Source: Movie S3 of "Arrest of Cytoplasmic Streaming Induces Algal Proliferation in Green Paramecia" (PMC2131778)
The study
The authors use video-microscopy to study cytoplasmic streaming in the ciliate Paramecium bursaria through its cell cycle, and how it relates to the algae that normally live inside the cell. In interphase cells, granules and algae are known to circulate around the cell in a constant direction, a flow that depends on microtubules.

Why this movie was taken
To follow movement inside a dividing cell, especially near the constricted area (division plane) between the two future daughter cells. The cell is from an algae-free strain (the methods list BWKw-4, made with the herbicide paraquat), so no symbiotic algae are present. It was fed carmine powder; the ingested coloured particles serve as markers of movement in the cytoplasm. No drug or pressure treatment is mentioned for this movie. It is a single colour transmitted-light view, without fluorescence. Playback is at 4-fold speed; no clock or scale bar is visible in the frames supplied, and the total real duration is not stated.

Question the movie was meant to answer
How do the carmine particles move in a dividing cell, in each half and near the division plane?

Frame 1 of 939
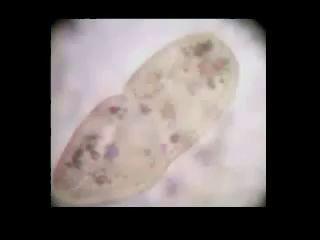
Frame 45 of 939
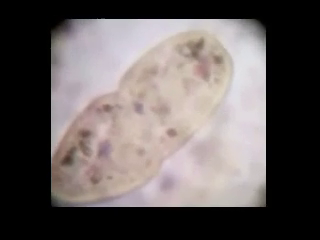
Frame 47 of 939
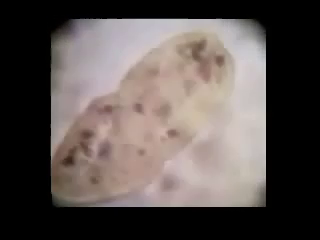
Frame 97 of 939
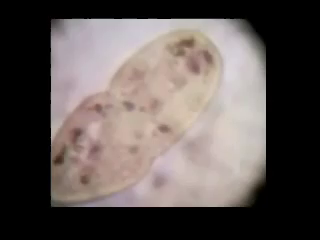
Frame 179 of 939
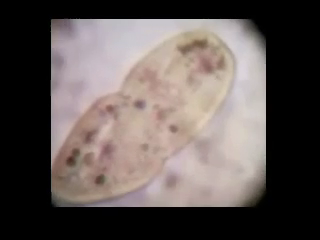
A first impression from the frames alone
Bulk streaming is absent while the bridge is still wide open, leaving only unco-ordinated local movement. Seen: clumps at the capped pole stay at that pole from frame 1 to 939, the flank bodies of the other half stay along the same flank, and neighbouring bodies move in different directions or reverse. No circuit forms in either half. The bridge remains most of the cell's width. Established: interphase endoplasm of this species circulates in one direction and the flow depends on microtubules. Inference: the flow is shut off before closure, probably by reorganisation of microtubules, and what remains is jostling or single motor pulls. Without algae in the cell, the arrest cannot be caused by symbionts. The movie does not include the onset, so it cannot show whether arrest precedes the furrow.

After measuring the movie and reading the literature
Internal flow stops in dividing green paramecium
In all three dividing Paramecium cells filmed, the contents only jiggle locally instead of circulating, which the authors already reported; why the flow stops was not tested in these movies.

A Paramecium in interphase turns its contents round like a conveyor belt. The first reader saw no such flow in this dividing, algae-free cell, only local motion. That is correct, and it is also the published result.

What was not testable comes first. The movies contain no tubulin or motor signal, no onset of the arrest, no interphase cell of the algae-free strain and no depth information. The cause is therefore untested.

After registering frames to the cell outline, I measured flow by block matching. Two of two untreated interphase cells circulate, with 95% and 84% of sites turning the same way. Three of three dividing cells do not, either as a whole or within a half. Added artificial rotations were recovered in all three, so a comparable flow would have been seen. In this cell, none of 59 long tracks strayed more than 8% of a cell length from its mean, and several flank bodies ended within about 2 pixels of where they began. The one nocodazole cell is nearly still.

Some measurements pull the other way. Local movement is lively in this speeded movie, seven of 59 tracks are fairly straight, and a very weak rotation cannot be excluded, especially in the poor early frames.

The paper says dividing cells almost arrest streaming, that particles oscillate locally, and that in this movie they 'did not rotationally move in the whole cell'. Figure 1B marks streaming absent from the early furrow stage, and Figure 4A plots confined particles.

Reader and authors differ on cause. The authors propose a division septum; the reader proposes microtubule change before closure. I lean slightly to the reader, by inference: a barrier would separate the halves but need not stop each one turning, and the authors say arrest lasts about 30 minutes after division. However, small compartments might not sustain a circuit, and pressure alone stops streaming in interphase cells, with mounting of dividing cells not described.

One dot moved from 20 pixels on one side of the line between the clefts to 10 on the other, frames 385 to about 690. The legend says particles never penetrated the plane. The view is a projection and the plane is drawn tilted, so this is no proof of passage.

The searches returned no other paper whose title or abstract opening describes streaming in dividing ciliates. What remains new is small: flow values per half and an untested doubt about the septum.

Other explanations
1. Division septum (the authors' explanation), including furrow geometry breaking the whole-cell circuit. For: algae-free band and confocal sections (Fig. 4B-C), little exchange between halves. Against: a barrier alone need not stop each half turning, and neither half turns in 3 of 3 cells; authors report arrest for about 30 min after division. But small compartments might not sustain a circuit, which was not tested. About 0.3.
2. Coverslip pressure. For: pressure alone stops interphase streaming (Fig. 2A), and mounting of dividing cells is not described. Against: 2 of 2 interphase cells in the same files stream; 3 of 3 dividing cells do not. No matched algae-free control. About 0.15.
3. Measurement artefact: drift, codec, sparse texture. Added rotations were recovered in all 3 dividing cells. Under 0.05.
4. Symbionts cause arrest: not needed in 1 of 1 algae-free cell, taking the authors' word that it is algae-free.

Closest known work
PMC2131778 (opened): nearest known, the same movie and same result; differs only in proposing a septum as cause. Left as new: numbers for each half, and an untested doubt about the septum.
PMC4987690 (opened, passages): cites it for algal doubling at host division; passages returned have nothing on streaming in division. PMC11839807 (opened, passages): streaming carries vacuoles in living alga-free P. bursaria; slowed streaming was a reason to stop observation; no dividing cells in the passages read.
Other hits were seen only as titles and abstract openings; none of those lines reports streaming in a dividing ciliate. The authors' reference 3 was not opened.

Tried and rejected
Drift: removed by outline registration. Opposite phases cancelling over time: checked by quarters in S3. Insensitive method: rejected by added rotations in all 3 dividing cells and by the interphase cells. Dot crossing the chord as proof of passage: rejected, projection only. Absolute speeds across movies: not relied on, since only S3 has a stated playback rate.

